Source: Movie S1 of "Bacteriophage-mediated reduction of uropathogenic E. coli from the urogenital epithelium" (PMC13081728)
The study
The authors test a lytic phage, ΦHP3, and a four-phage cocktail against uropathogenic E. coli in culture media, on human vaginal and bladder epithelial cell lines, and in the mouse vaginal tract.

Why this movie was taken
It accompanies the tests of how phage and vaginal epithelial cells behave together. The cells are VK2/E6E7, an immortalized human vaginal epithelial line. ΦHP3 particles were labelled with the nucleic acid dye SYBR-Gold (green). Following the related figure, blue should be nuclei (Hoechst) and magenta/purple cell membranes (wheat germ agglutinin). Related still images also use red bacteria; the movie caption mentions none. Single confocal view, 60× oil objective, imaging begun immediately after phage was added. The methods give 30-s intervals for 10 min, with representative frames extracted; the clock runs 00:00 to 00:10 over 11 frames, so it is probably hours:minutes, about 1 min per frame. The green arrow was added by the authors. Scale bar 10 µm.

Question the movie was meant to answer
Where are the labelled phage particles relative to the cells, and does this change during the recording?

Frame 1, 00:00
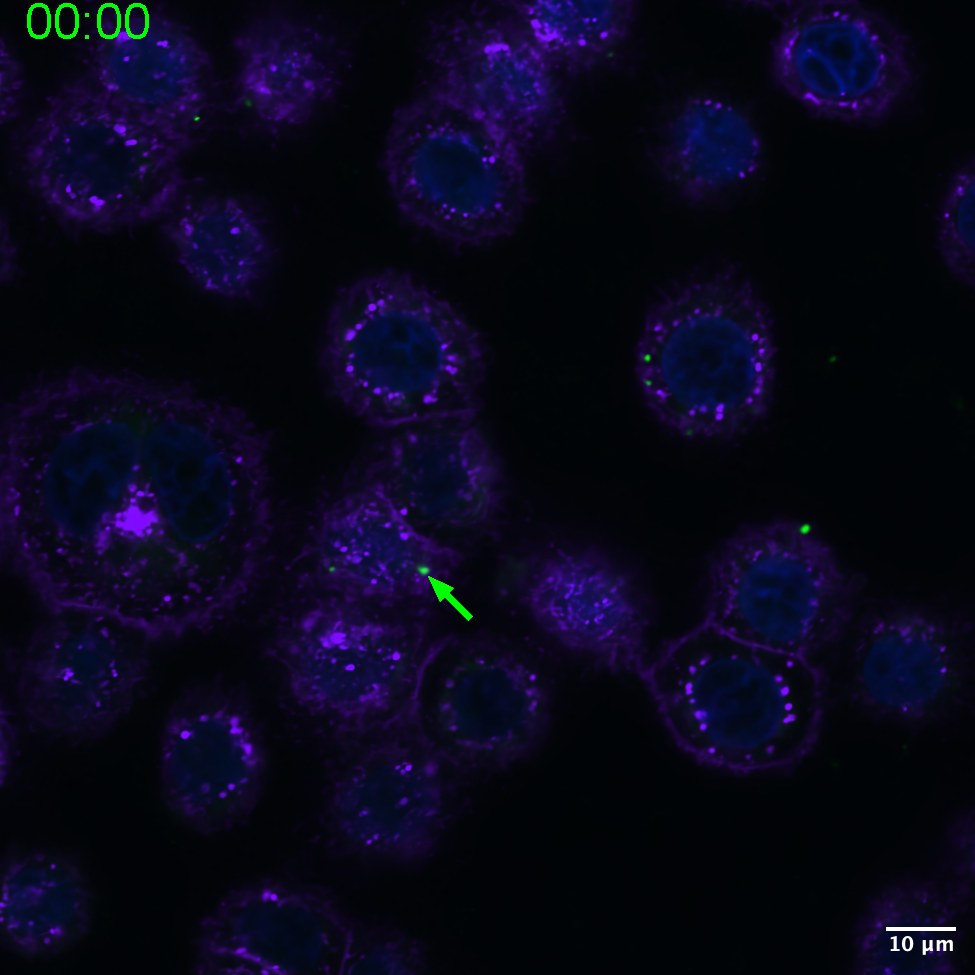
VK2 vaginal epithelial cells are not hosts for ΦHP3, whose attack on *E. coli* appears to depend on bacterial lipopolysaccharide (resistant strains carry mutations in its synthesis, PMC9429881). Any association must therefore rest on nonspecific adhesion or on the cells' own membrane traffic. Other epithelial lines take up phage by macropinocytosis (PMC10602308); the movie probes whether labelled particles stay outside, stick or enter.

The cells already have an active-looking endomembrane system. Wheat germ agglutinin, which binds sialic acid and N-acetylglucosamine, marks thin cell borders and many puncta ringing the Hoechst-stained nuclei, probably lectin internalized into endosomes plus some Golgi. In the large, apparently binucleate cell they converge between the nuclei, as expected of a pericentriolar hub, and a WGA-rimmed, dark-centred vacuole about 3 µm wide sits against that hub.

At time zero, SYBR-Gold particles are sparse but mostly already with cells. The arrowed one lies near the edge of a cell sectioned close to its surface, with a dimmer one on that cell's far side. Another sits on a cell's outer margin. In a cell cut through its middle, a pair lies in the cytoplasm beside the nucleus, as surface attachment or very early entry would allow, and a third, blurred spot lies at its lower edge. One lies among a fourth cell's thin protrusions. The brightest, about 1 µm or more, exceed one virion and could be clumps, blur or dye-bound debris. One plane cannot prove internalization.

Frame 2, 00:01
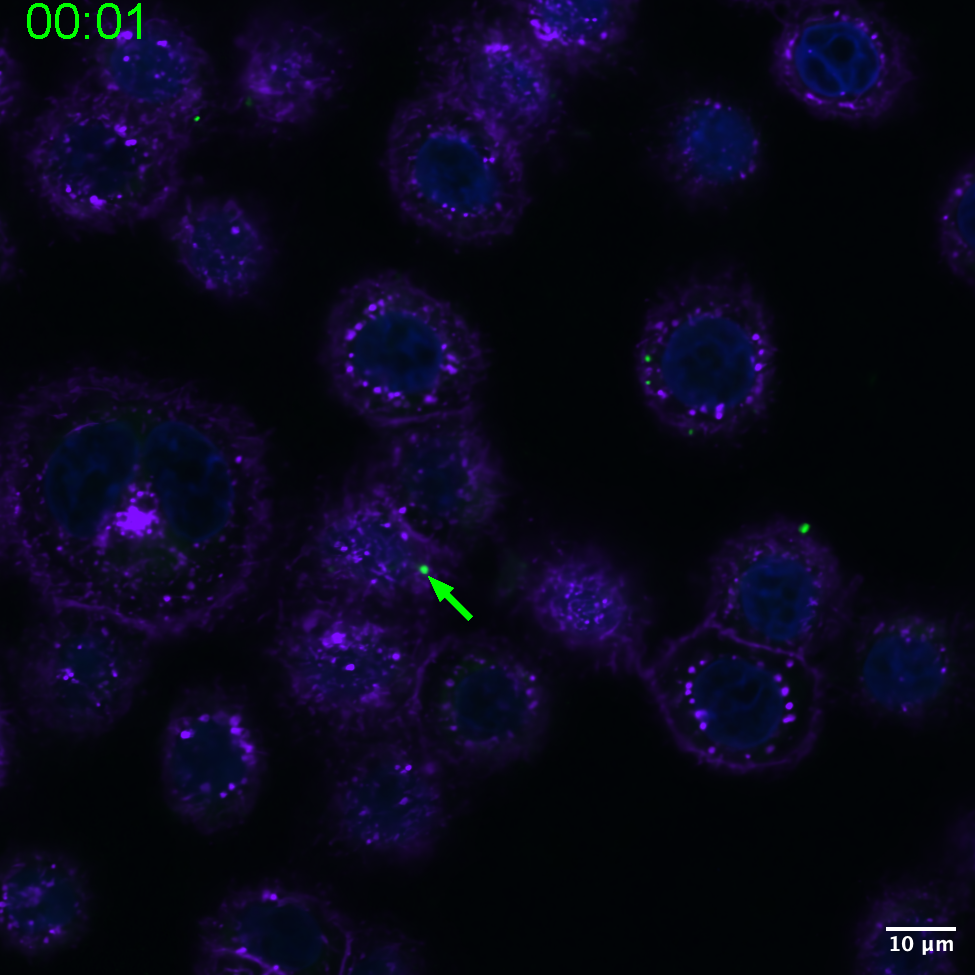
Most of the phage signal that was with cells at the start is now held in place, which points to tethering rather than chance contact. The arrowed particle, the one on the outer margin of its cell and the pair in the mid-sectioned cell all keep their positions to within a fraction of a micrometre. A free particle, even a 1 µm clump, should diffuse roughly 10 µm in a minute, and the faint spot seen in the medium has indeed gone. The particle beyond the main outline of a fourth cell is equally still; it sits among that cell's thin WGA-positive protrusions, so it is probably caught on cell surface rather than on bare substrate.

The arrowed cell's second, dimmer particle has almost vanished, probably by leaving the focal plane or detaching, while the third spot, at the lower edge of the pair's cell, has sharpened. The arrowed one looks rounder, perhaps through a slight focus change.

Small WGA-positive puncta rearrange in several cells, consistent with ongoing membrane traffic, but no phage particle visibly moves inward. Stillness cannot separate surface binding from a docked vesicle.

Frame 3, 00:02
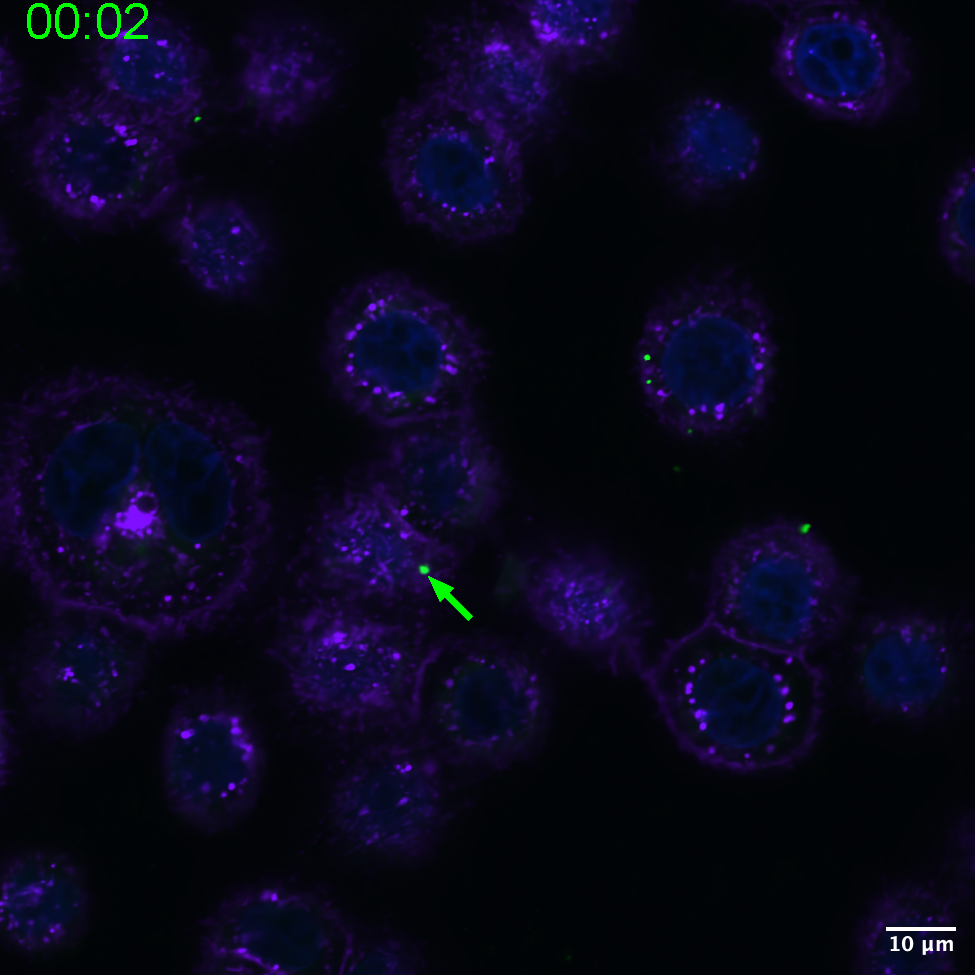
The cells keep hold of their phage signal for another minute, with no sign of inward transport. The arrowed particle, the margin-bound one and the pair beside the nucleus stay in place. Endosomes on microtubules can cover several micrometres in seconds, but the larger WGA-positive puncta in the pair's cell are just as still, so stillness alone does not exclude a vesicle. The pair lies in the WGA-bright cytoplasm without clear overlap with the bright perinuclear puncta. It could be in separate, stationary vesicles, or on a membrane fold above or below this plane. The pair looks brighter, most simply from a small focus shift. The margin particle is dimmer but keeps its oval outline.

The arrowed cell's second particle is now lost from view. A faint spot has become distinct at the opposite edge of the pair's cell, either a new arrival or a held particle entering focus. Phage is still being exchanged with the medium: another faint new spot lies a few micrometres outside that cell, not attached to it.

In the binucleate cell, the WGA rim of the vacuole beside the pericentriolar hub is now more complete, probably because it is better in focus. The vacuole has kept its size since the start and contains no visible phage signal, so nothing links it to phage.

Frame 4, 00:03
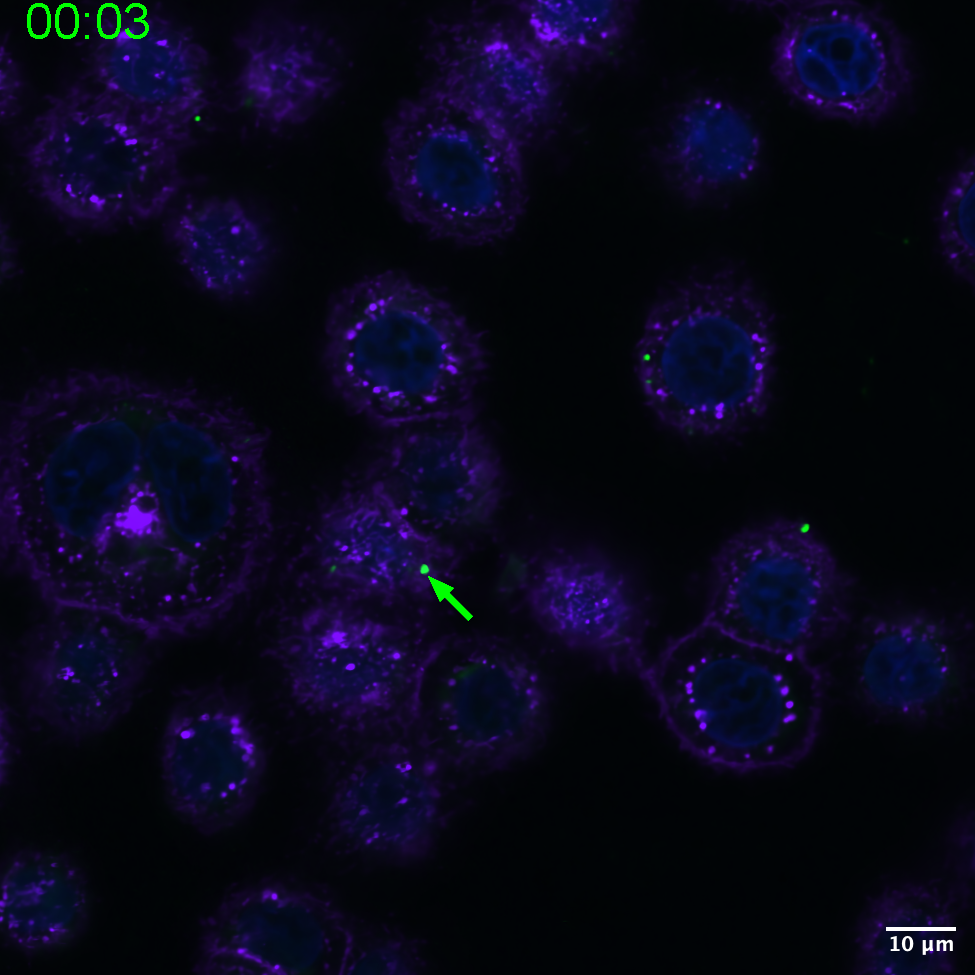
The cells still hold their phage signal without carrying it inward: the arrowed particle, the margin particle and the pair beside the nucleus all keep their positions. The pair's two members now behave differently, the lower one dimming while the upper stays bright. A uniform focus shift, suggested earlier for their brightening, would fit this only if they sit at different depths; more likely they are separately held and the lower one has moved slightly out of plane. The third spot, at that cell's lower edge, has blurred in place, while the faint one on its opposite edge persists.

The arrowed cell's second particle is back on the far side of the cell, within about 0.3 µm of where it was at the start. A held particle returning to the focal plane explains this better than a new arrival landing on the same site. The faint spot outside the pair's cell has gone, and others appear in the medium, as expected of free phage.

Weak, diffuse SYBR-Gold-channel haze beside one nucleus could be out-of-focus phage, leaked dye or autofluorescence. The binucleate cell's vacuole is unchanged in size and still without phage signal.

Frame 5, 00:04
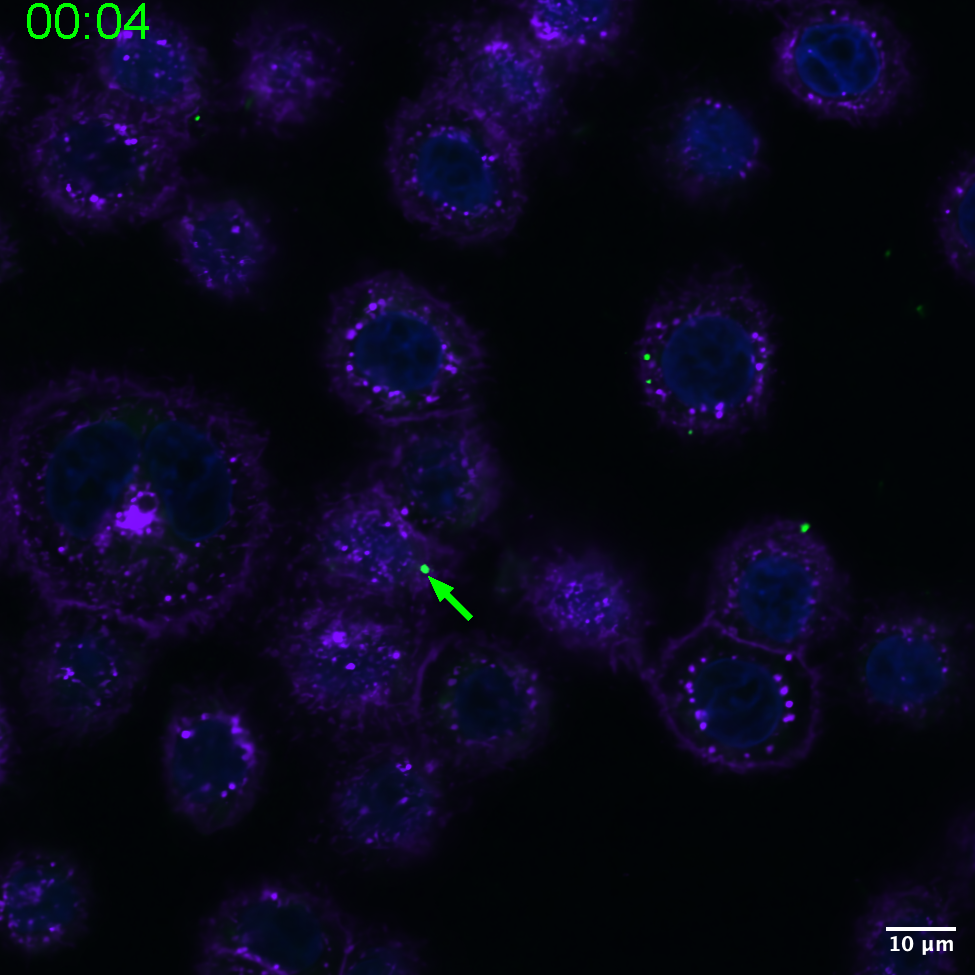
The cells keep their few phage particles tethered without moving them inward. The arrowed particle, the margin clump and the pair beside the nucleus all hold position. The pair's lower member is sharp again in the same place, so its earlier dimming was probably a brief excursion out of the focal plane rather than detachment or loss of signal.

The third spot, at the lower margin of the pair's cell, is also sharp again at the site where it was clear at 00:01 and 00:02 and blurred a minute ago. It is therefore a held particle moving in and out of focus rather than a fresh arrival, and its edge position favours surface attachment over uptake. The faint spot on the opposite edge of this cell has dropped out of view.

The arrowed cell's second particle has faded to a trace at its own site, so another excursion in depth is likelier than escape. Faint spots in the medium have again changed places, as free phage should.

Meanwhile small WGA puncta shift around several nuclei, so membrane traffic continues without visibly carrying these particles. The binucleate cell's vacuole persists, still without phage signal.

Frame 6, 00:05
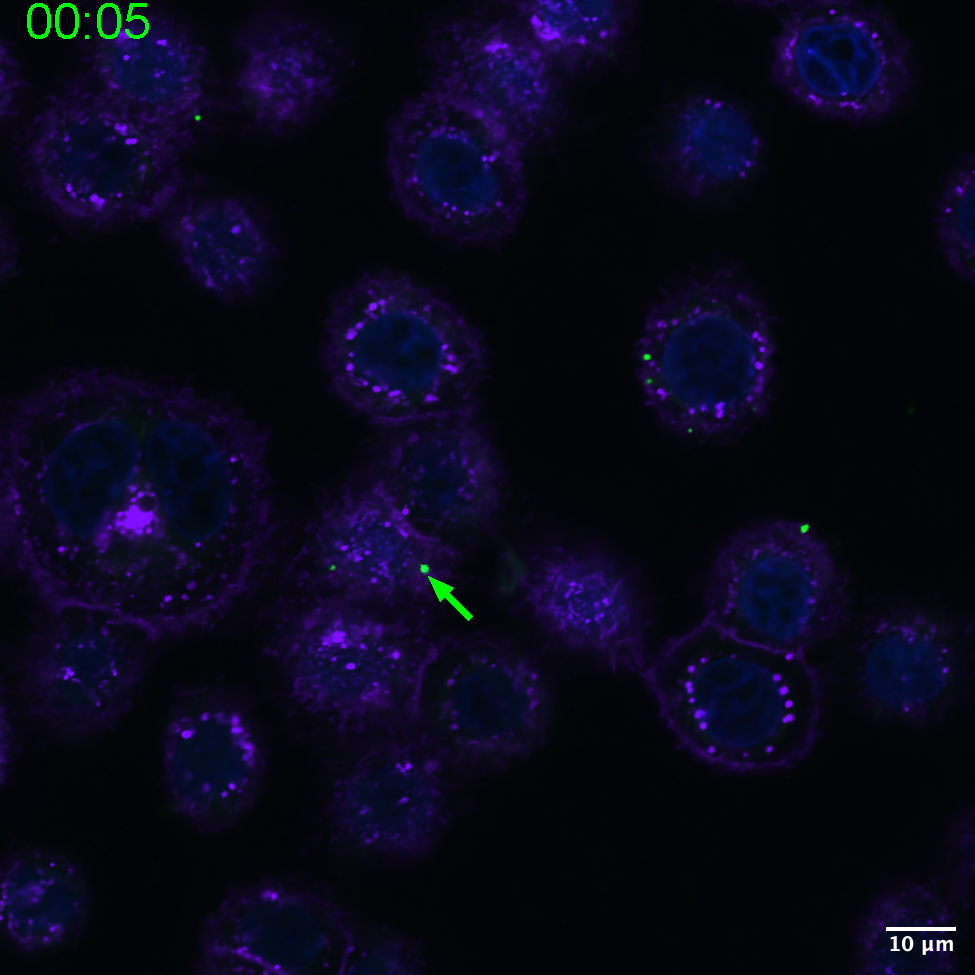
The arrowed cell again shows its second phage particle, on the side opposite the arrowed one, at the same site as at the start and at 00:03. A tethered particle moving in and out of the focal plane explains this repeated return better than successive arrivals. It lies beside the WGA puncta without clear overlap, so its position cannot distinguish surface from vesicle.

The arrowed particle, the margin clump, the pair beside the nucleus and the third spot at that cell's lower edge all stay put, so five minutes have brought no visible inward transport. The faint spot on the opposite edge of that cell has also returned in place, suggesting one more held particle. Free spots in the medium have been replaced again. A weak haze between the arrowed cell and its neighbour has been at the same place since the start, so it is more likely anchored debris or a membrane fragment than free phage or dye.

In the binucleate cell, small WGA puncta rearrange around the hub while the vacuole persists, still without phage signal.

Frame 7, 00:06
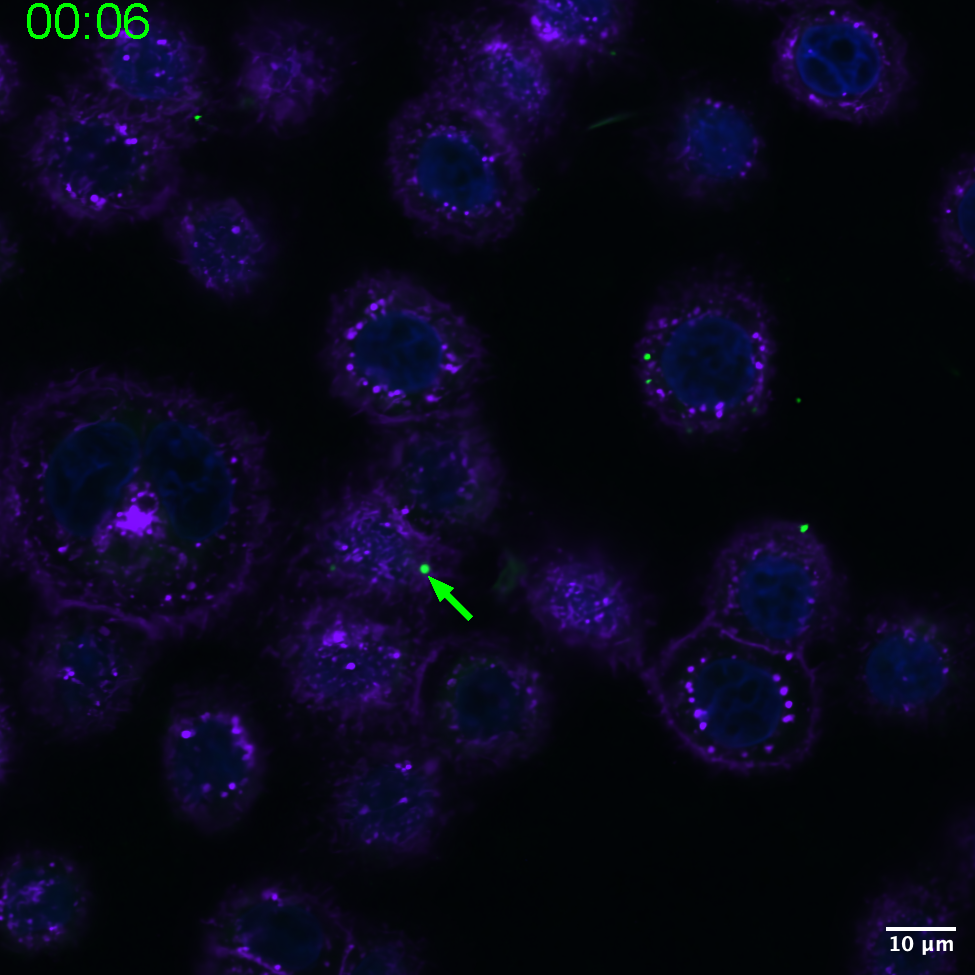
The cells still anchor their phage signal without drawing it inward. The arrowed particle, the margin clump and both members of the pair beside the nucleus remain in place. The small spots are less steady: the arrowed cell's second particle has dimmed to about a third of its last brightness, and the one at the lower edge of the pair's cell is now a faint blur at the same site, while the faint spot on that cell's opposite edge holds its brightness. Fading without sideways movement fits slight shifts in depth of a held particle or of the cell surface, although detachment cannot be excluded until they return.

The weak haze between the arrowed cell and its neighbour keeps its place while changing shape, as a flexible, anchored, dye-binding fragment might. A new spot beside the pair's cell shows that particles still move through the medium. Away from the cells' main outlines, a thin streak about 6 µm long is too elongated to be one still virion and may be a fibre or a moving particle; fainter elongated signals lay a few micrometres away at 00:01 and 00:04, which favours a floppy fibre drifting through the focal plane.

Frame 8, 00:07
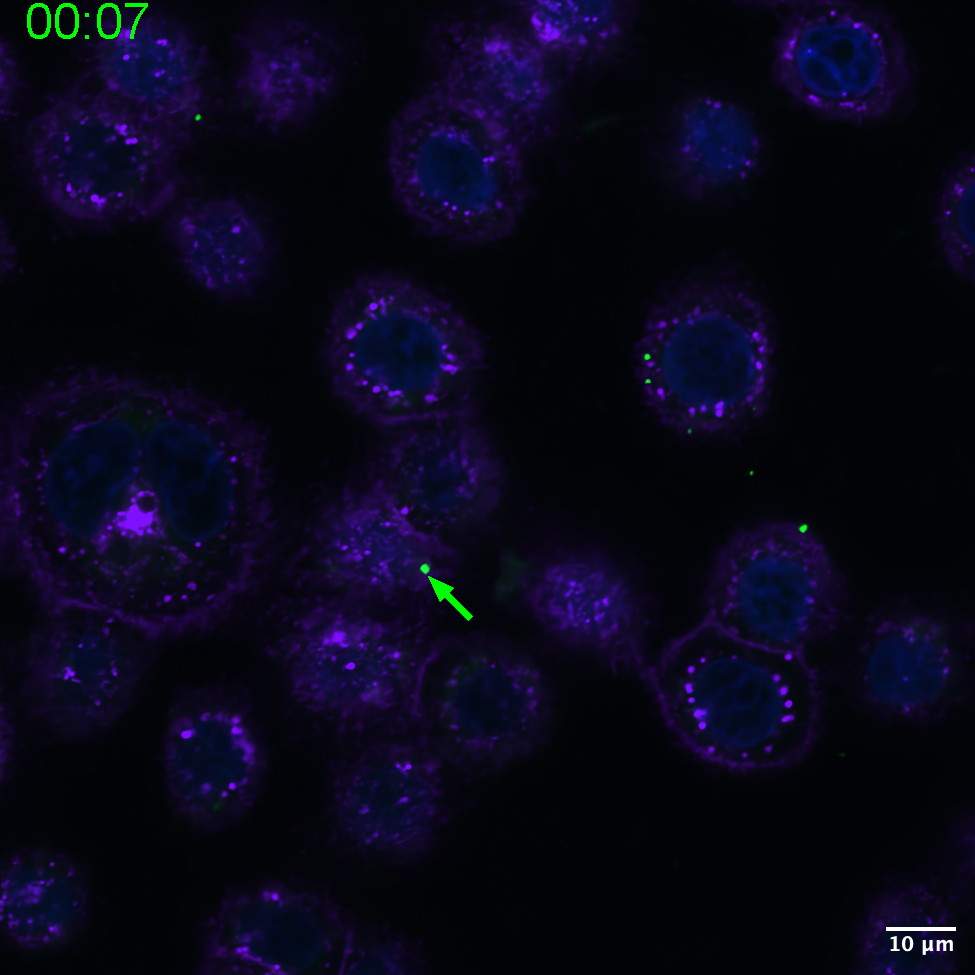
The cells keep the same few phage particles in place, and one doubtful case is now clearer. The third spot, at the lower edge of the pair's cell, is sharp again at its old site after fading to a blur, so it was probably held throughout and only shifted in depth. The arrowed cell's second particle has instead almost disappeared, leaving loss or a deeper excursion open.

The arrowed particle, the margin clump and the pair beside the nucleus have not moved inward. Seven minutes without visible transport favours stable attachment, although a stationary vesicle would look the same. In the medium, the spot beside the pair's cell has gone and others appear elsewhere, so free phage still passes through. The faint streak has dimmed but kept its place, which makes a fibre likelier than the moving particle I allowed for.

In the binucleate cell, WGA puncta border the persistent vacuole, perhaps docked endosomes, but its lumen still shows no phage signal.

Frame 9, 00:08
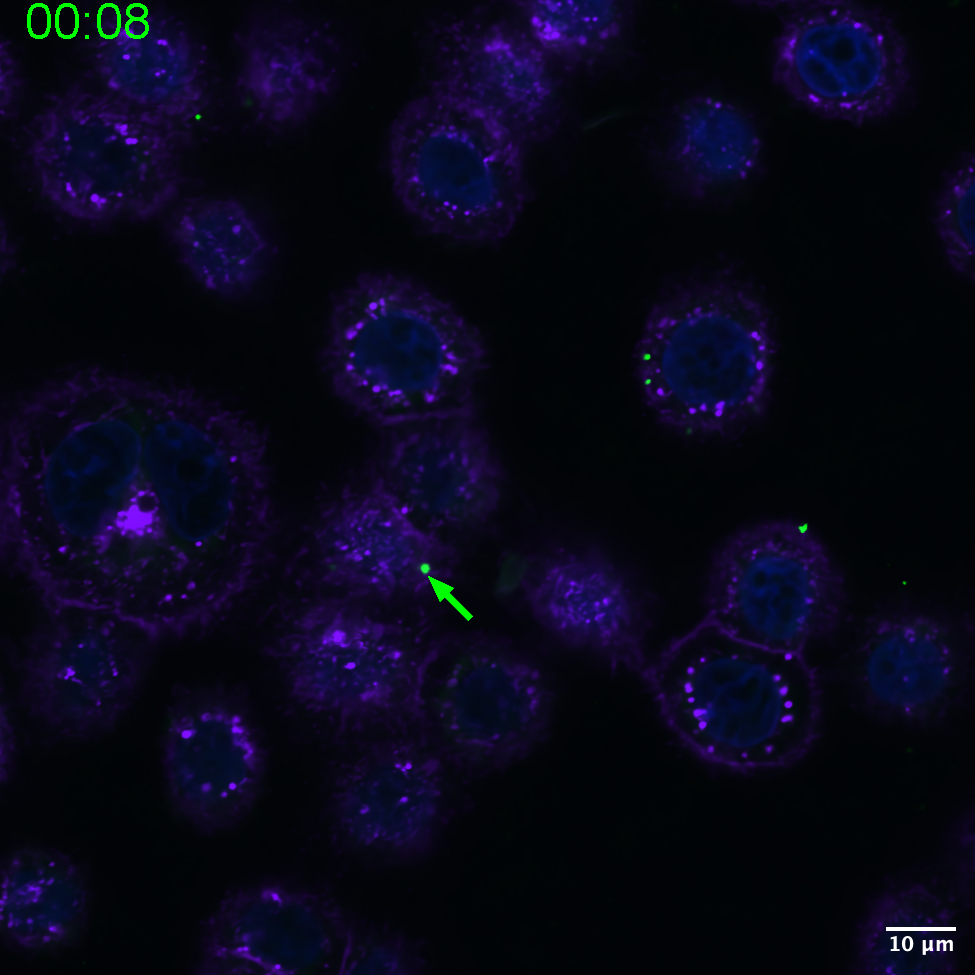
The cells still hold their phage signal without drawing it inward. The clump on the outer margin of its cell stays at its site and keeps its long axis in the same direction. Its outline is notched in this frame only, too brief and too near the limit of resolution to show that it pivots. Its size, roughly 1 by 1.4 µm, still suggests a multi-particle aggregate on the cell surface, but out-of-focus light or debris could look similar. The arrowed particle stays roughly round and still, and the pair beside the nucleus has not moved.

The third spot, at the lower edge of the pair's cell, is a blur again at its old site, so it probably keeps shifting in depth. The arrowed cell's second particle persists as a faint trace in place, which favours a deeper position over the loss I left open.

Free phage still passes through: the spot between the pair's cell and its neighbours has gone, and another appears near a different cell. The binucleate cell's vacuole keeps its bordering WGA puncta and still lacks phage signal.

